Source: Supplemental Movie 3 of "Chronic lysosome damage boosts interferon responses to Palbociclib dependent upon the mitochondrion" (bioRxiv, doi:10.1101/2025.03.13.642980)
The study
The authors treat human cancer cell lines with palbociclib, a CDK4/6 inhibitor drug known to accumulate in lysosomes, or with LLOMe, a standard lysosome-damaging compound, and examine lysosomes, mitochondria and cell signalling.

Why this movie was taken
It is one of two live recordings following galectin 8 structures and mitochondria together. The cells are A549 human lung adenocarcinoma cells with ATG5 deleted (autophagy-deficient), treated with 10 µM palbociclib for 6 h. MitoTracker Red and fresh drug were added 30 min before imaging. Green is YFP-GAL8 (galectin 8), which gathers on damaged lysosomes; red/orange is MitoTracker, marking mitochondria; yellow is where the two signals overlap in the image. Single panel showing a small region, imaged with a 100x objective and super-resolution radial fluctuation (SRRF) processing. 31 frames, about 20 s apart if evenly spaced; the printed clock runs from 0 to 10 min. Scale bar 2 µm. There is no untreated control in this movie.

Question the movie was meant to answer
How do YFP-GAL8 structures move and where do they lie relative to mitochondria over about 10 min?

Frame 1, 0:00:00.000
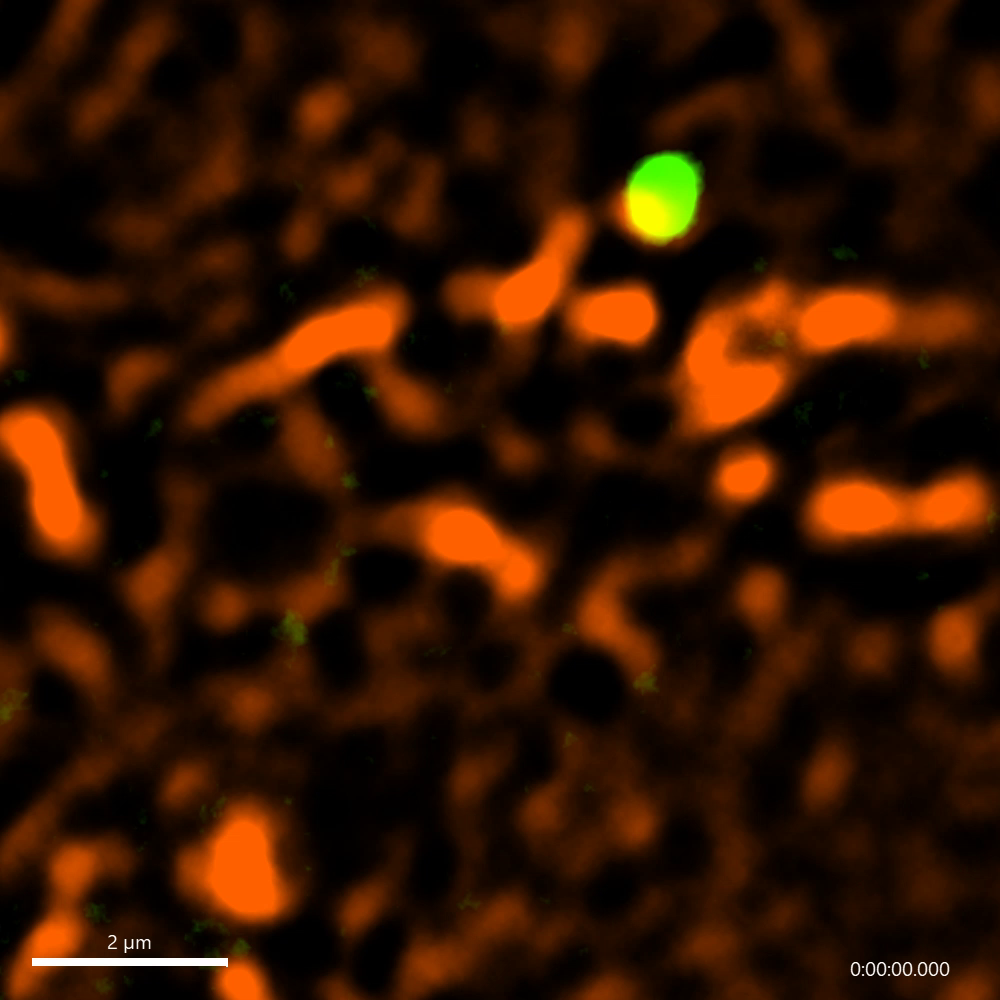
Galectin 8 is a cytosolic lectin that normally stays diffuse, because the glycans it binds line the inside of lysosomes. When a lysosomal membrane ruptures, those glycans are exposed and galectin 8 collects on them. Palbociclib is a weak base that becomes trapped in acidic lysosomes, and after 6 h some may be damaged. Without ATG5, these cells lack canonical LC3 lipidation, so damaged lysosomes probably persist rather than being cleared by autophagy. MitoTracker Red enters mitochondria largely according to their membrane potential. The recording asks whether damaged lysosomes move, and whether they stay near mitochondria.

At the start, one compartment, about 0.8 µm across, carries dense YFP-GAL8, consistent with a lysosome already ruptured; the remaining YFP-GAL8 specks are too faint to interpret confidently. MitoTracker signal overlaps one side of this compartment, suggesting a mitochondrion pressed against it, although stacking in depth or dye inside the lysosome could look the same. The nearby mitochondria are mostly short rods and rounded bodies, one curled into a hook, among dimmer strands that may be out of focus or weakly loaded. Without an untreated control, this fragmented look cannot be assigned to palbociclib. The round unlabelled gaps could be swollen vesicles, but no marker identifies them.

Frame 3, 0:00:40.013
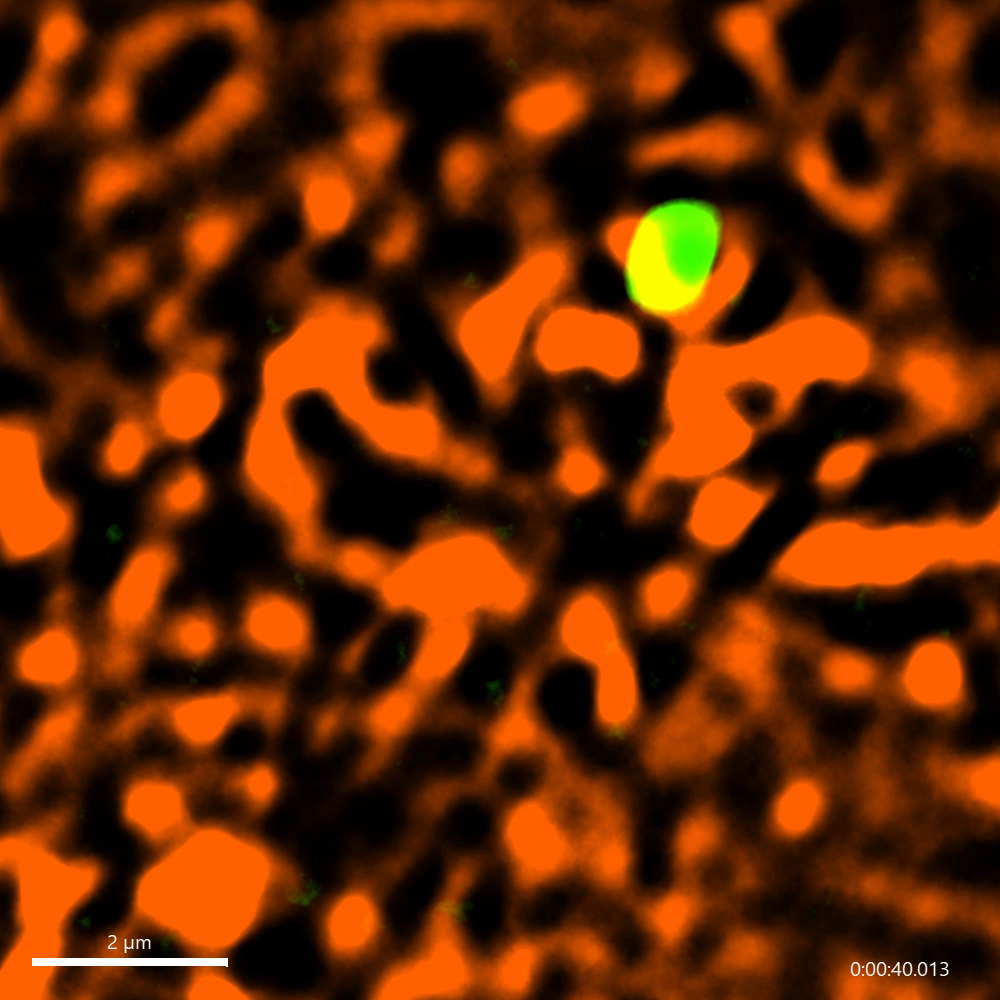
The galectin 8-coated lysosome stays closely associated with mitochondrial membrane as it shifts toward the hooked mitochondrion. It travels about 0.6 µm in 40 s, but neighbouring mitochondria also move in partly the same direction, so some of this is shared drift or cytoplasmic flow. The remainder could reflect motor-driven movement or a tether pulling.

The overlap changes from one side, to the centre, to a broad crescent, and MitoTracker now extends beyond both flanks of the lysosome. A mitochondrion curving around or beneath it fits this better than dye confined within the lumen, though overlap in depth alone does not prove contact.

MitoTracker brightens across the field, too uniformly and quickly to read as rising membrane potential; focus or SRRF scaling is likelier. The hooked mitochondrion now looks continuous with its neighbour, but fusion cannot be separated from a faint existing bridge becoming visible. For the same reason, the earlier fragmented look was partly a matter of dim connections, and the lysosome's apparent enlargement is not secure evidence of swelling.

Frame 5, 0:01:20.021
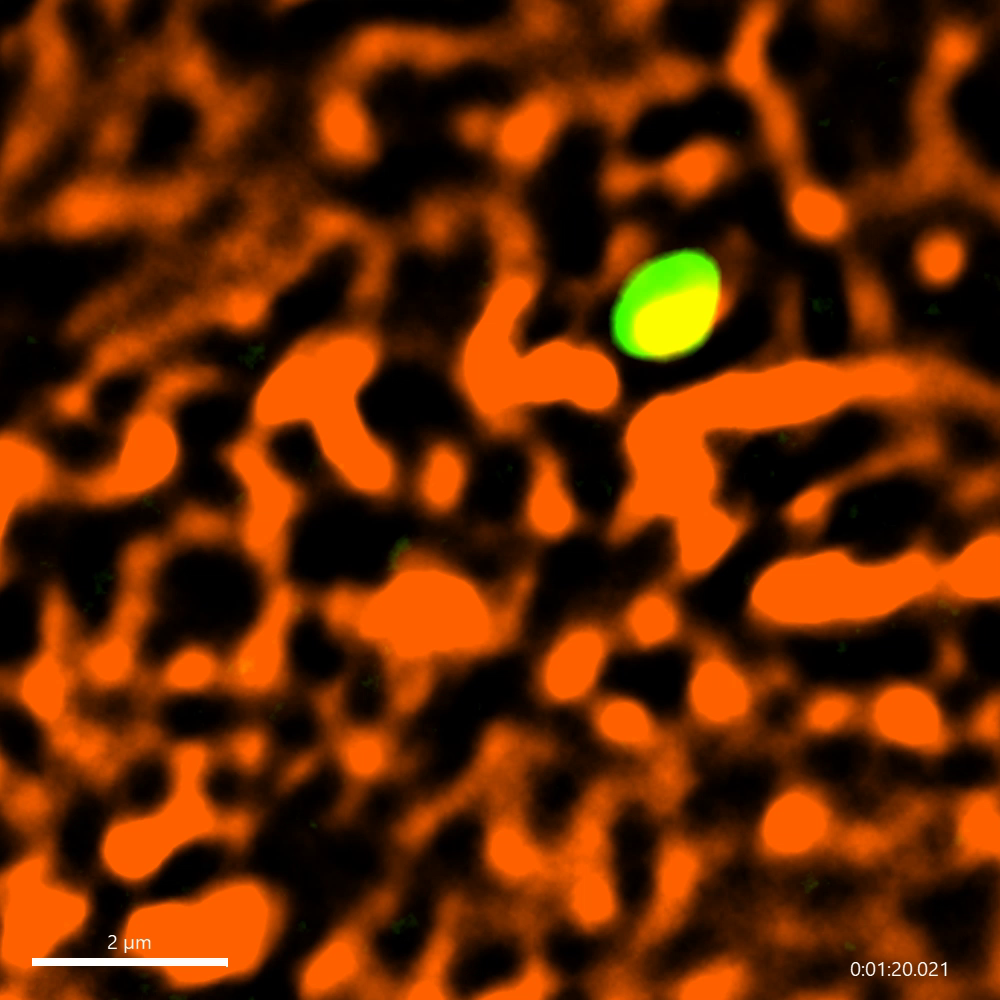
The galectin 8-coated lysosome mostly rides with its surroundings: it shifts about 0.5 µm, but nearby mitochondria move about as far in a similar direction, leaving only about 0.2 µm of relative displacement. Drift or cytoplasmic flow explains most of this, with no clear motor-driven run. YFP-GAL8 stays dense, so there is no sign of the damaged compartment being resolved.

The MitoTracker overlap swings to the opposite lower side, while the flanks and the bridge to the hooked mitochondrion largely disappear. A mitochondrion may have slid or tilted beneath the lysosome, but my earlier preference for one curving around it is now weaker; dye or mitochondrial material inside the compartment becomes more plausible.

The mitochondria keep remodelling. Two neighbouring rods join into an L within 20 s and remain joined, possibly by fusion. The arched mitochondrion shows a separate piece beyond one tip, then a break in its other arm, possibly fission. Overlap and focus changes could mimic both.

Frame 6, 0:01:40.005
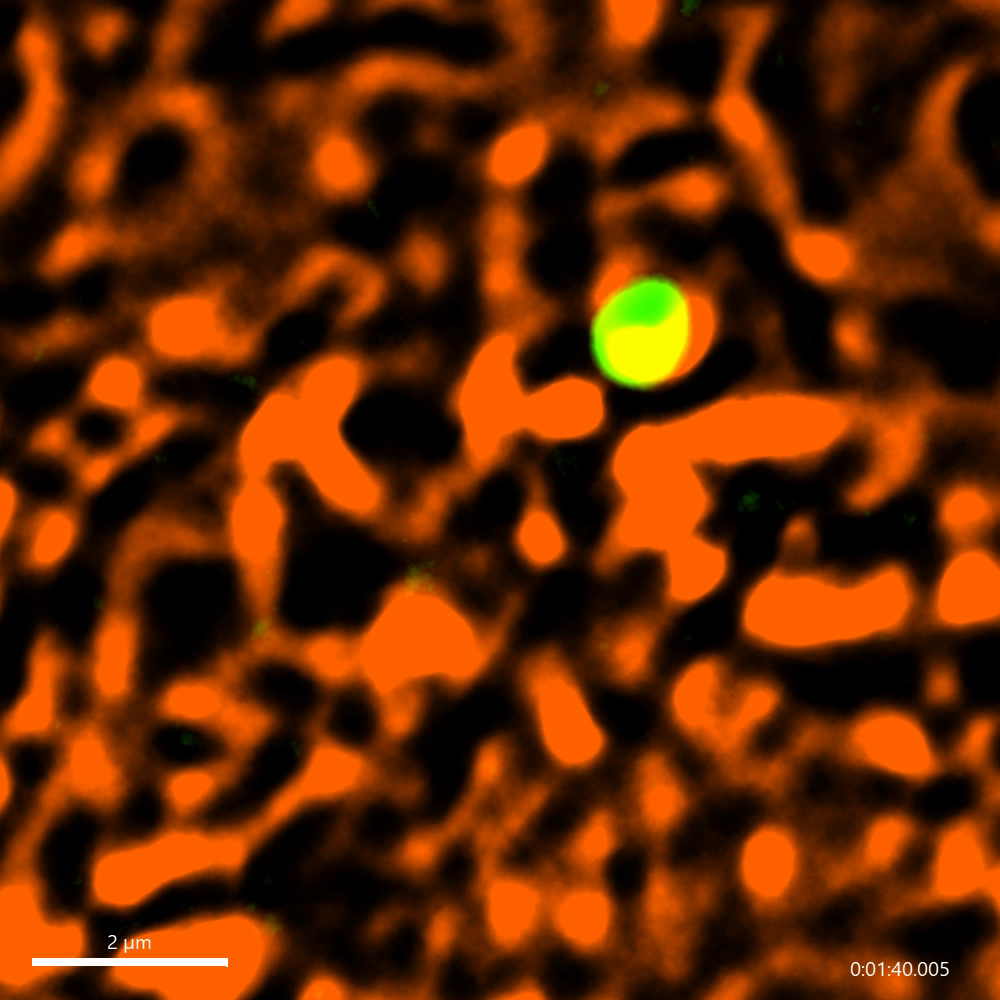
The galectin 8-coated lysosome still moves mainly with its surroundings: it shifts about 0.4 µm, but nearby mitochondria move most of that distance in a similar direction, leaving roughly 0.1 µm of relative displacement. Passive transport or field drift explains this better than a motor-driven run. Dense YFP-GAL8 indicates that the damage-marked compartment persists.

MitoTracker overlap broadens, and a crescent of it reappears outside the lysosome's flank. Dye or mitochondrial material wholly inside the lysosome cannot easily explain that crescent, so a closely apposed mitochondrion, partly above or below it, again becomes more plausible. Actual membrane contact remains unproven.

Among the mitochondria, a long rod loses its narrow bridge to its neighbour, possibly by fission, while the hooked mitochondrion's tip fades, perhaps by tilting out of focus. The arched mitochondrion now looks continuous with the strand below its arm, so the earlier apparent break there was probably not a lasting fission. The L-shaped pair remains joined.

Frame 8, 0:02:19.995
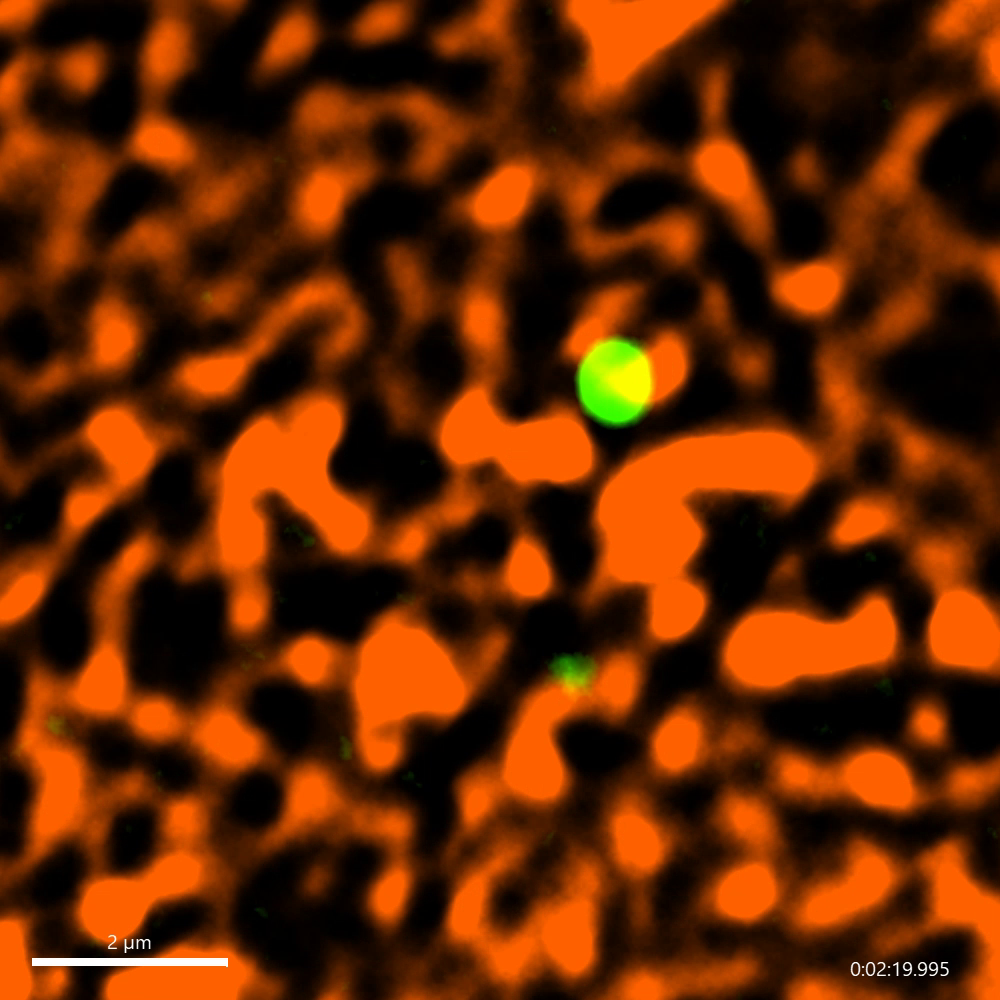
A second galectin 8 structure is now visible, suggesting another damaged lysosome. Absent at 1:40, it first shows faintly and within 20 s grows into a brighter patch about 0.4 µm across, at the tip of a rod-shaped mitochondrion that has bent into a hook. Galectin 8 may be accumulating on freshly exposed glycans, but a coated lysosome rising into focus would look the same. In those 20 s it shifts about 0.4 µm relative to its drifting surroundings, hinting at independent movement, though its faint outline makes this tentative.

The large coated lysosome still travels mostly with its neighbours, shifting about 0.1 µm relative to them. Its MitoTracker overlap narrows to a wedge leading into a distinct mitochondrial body on its flank, strengthening the case for close apposition over luminal dye. Its apparent shrinkage may reflect focus or SRRF processing.

The L-shaped pair of mitochondria parts along a narrow seam at 2:00 and is joined again by 2:20. Bridges elsewhere vanish and return as quickly, so none of these joins or breaks is good evidence of fission or fusion.

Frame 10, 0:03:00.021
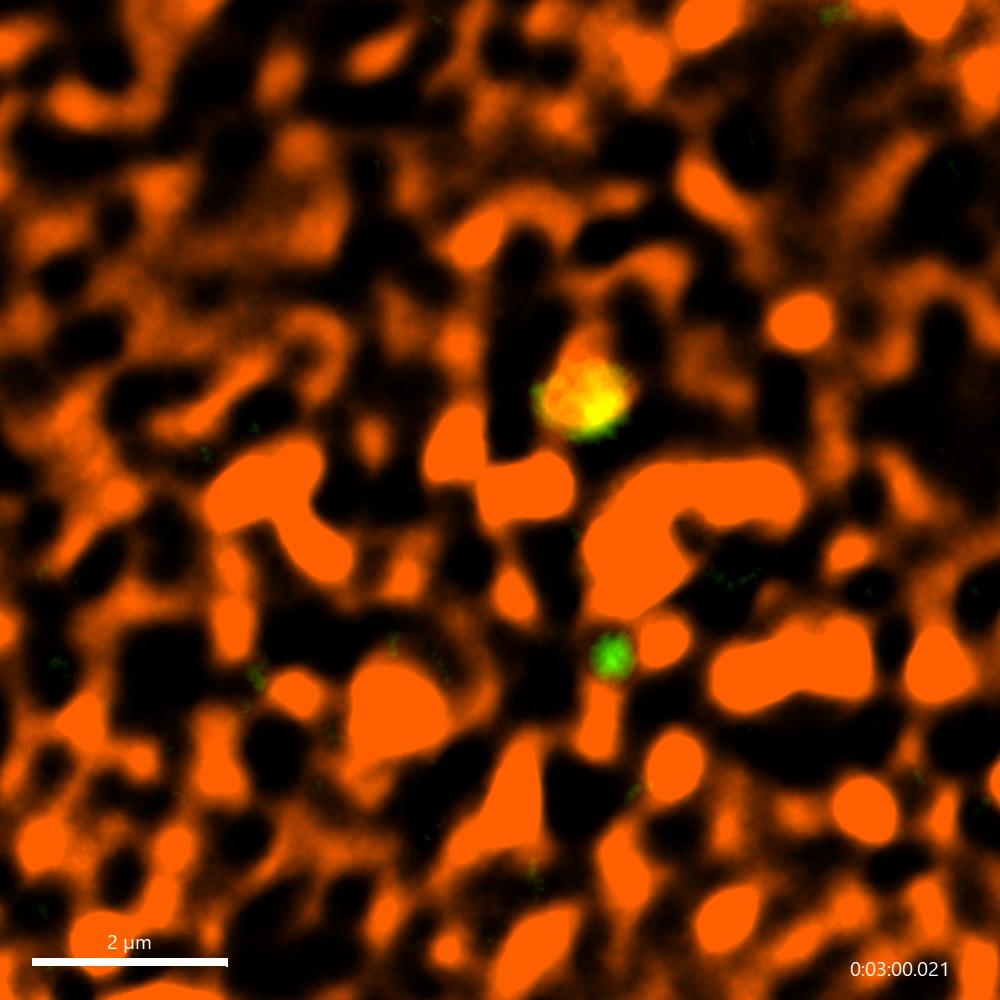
The second galectin 8 structure persists and moves independently of its surroundings. For 20 s it mostly rides along, then over the next 20 s it shifts roughly 0.6 µm against the shared drift, leaving the side of one rod-shaped mitochondrion for the gap between that rod's tip and a rounded mitochondrion. This suggests that a damaged lysosome can still be carried, probably by motors along microtubules, and can change mitochondrial neighbours. It is also rounder and brighter, fitting either continued galectin 8 recruitment or a rise into focus. The mitochondrion whose hooked tip it first touched has lost that tip.

The large coated lysosome moves only about 0.2 µm relative to its neighbours. MitoTracker first covers its upper part, continuous with a mitochondrial body outside it, then nearly all of it. A mitochondrion sliding over or under it fits best. Its YFP-GAL8 is weaker and patchier, but the mottled outline makes a focus or SRRF effect as likely as galectin 8 loss.

The arched mitochondrion's left arm pinches and stays narrowed, a possible fission, though faint signal still bridges it.

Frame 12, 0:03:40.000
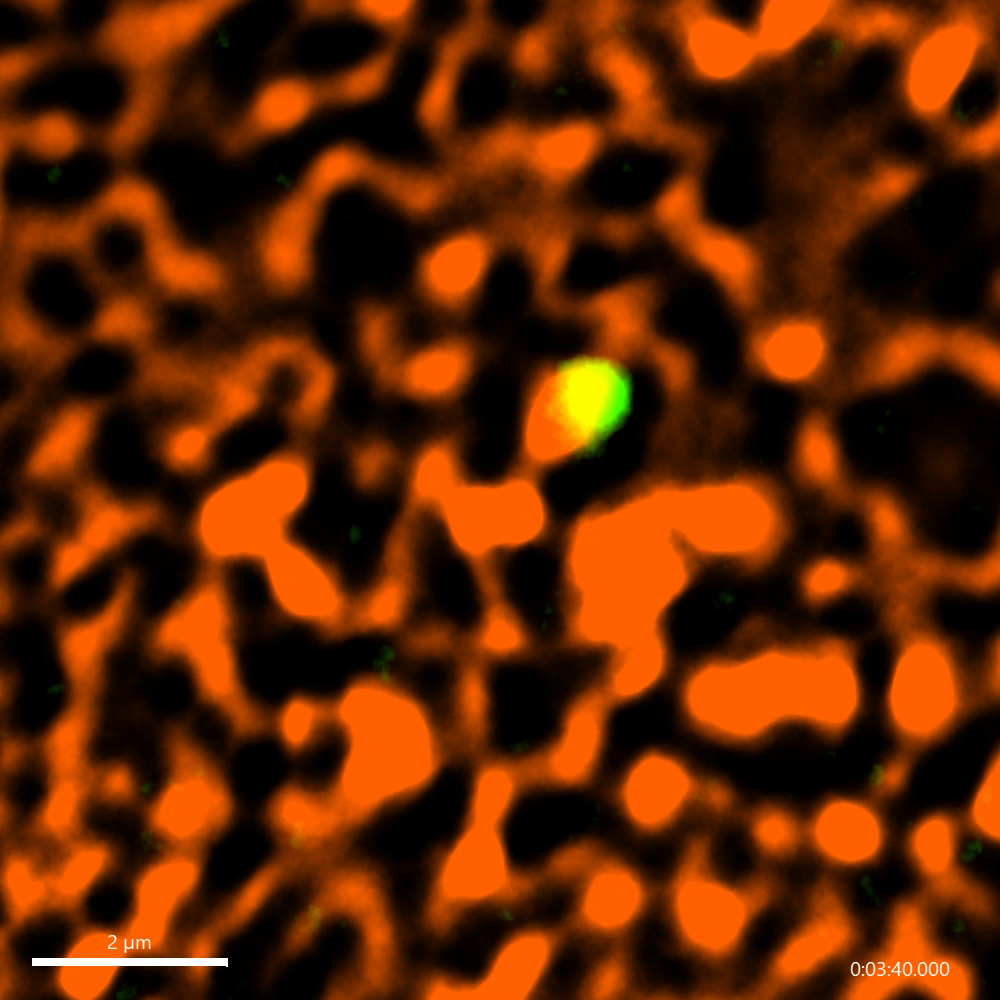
The large galectin 8-coated lysosome no longer simply rides with its surroundings. Over 40 s it stays almost in place in the field while nearby mitochondria shift about 0.3 µm, giving roughly 0.4 µm of relative displacement. All parts of the field shift together, so the shared motion is probably the whole cell or sample moving. The lysosome is therefore travelling back through the cytoplasm rather than being held still, perhaps by motor pulling, although its changing outline makes the distance approximate. MitoTracker first overlaps its upper part, then forms a body projecting from the opposite lower flank, so the site of apposition has probably shifted, or a different mitochondrion is involved. YFP-GAL8 becomes dense again, so the earlier weakening was probably a focus or SRRF effect rather than galectin 8 loss.

The second galectin 8 structure stays compact and bright beside the rounded mitochondrion for 20 s, then is gone 20 s later. Movement out of focus is likelier than such fast repair or galectin 8 release. That mitochondrion now appears joined to the large hooked one, possibly by fusion, though overlap could look the same.

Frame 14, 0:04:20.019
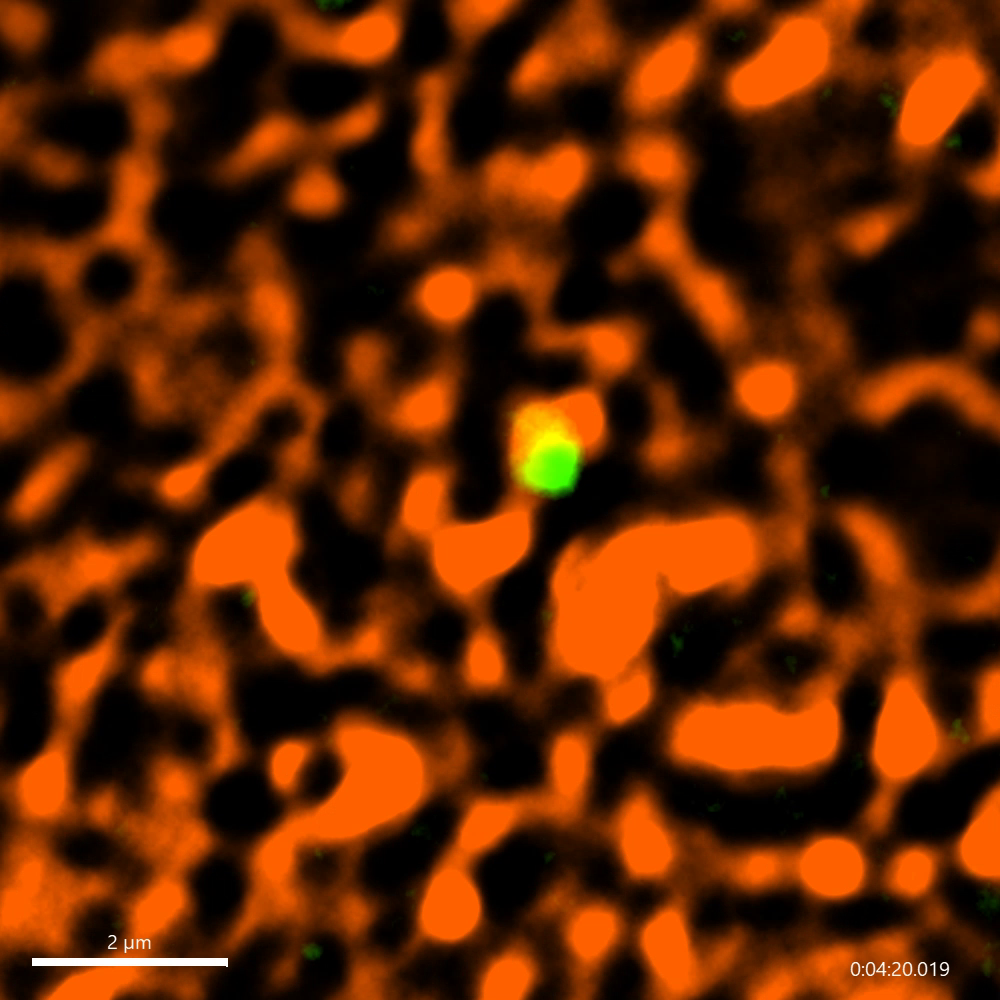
The galectin 8-coated lysosome now moves clearly against its surroundings, but without a sustained run. Over 20 s it shifts about 0.4 µm relative to nearby mitochondria, sideways and partly against the shared drift. Over the next 20 s it moves a similar distance in the drift direction, outpacing its neighbours. Such a change of direction fits brief, opposing motor pulls or a lysosome jostling on a loose tether.

MitoTracker overlap switches from the lower part of the lysosome to its upper part, where it meets a mitochondrial body on the flank. The lysosome has probably slid past or around this mitochondrion, approaching another one below while keeping its first neighbour. Its persistent YFP-GAL8 gives no sign of clearance.

The second galectin 8 structure does not return, so its fate stays unknown. The broad join between the rounded mitochondrion and the large hooked one narrows to a dim neck within 20 s and stays narrow. Passing contact or overlap now looks likelier than the fusion I suggested, although the neck does not break.

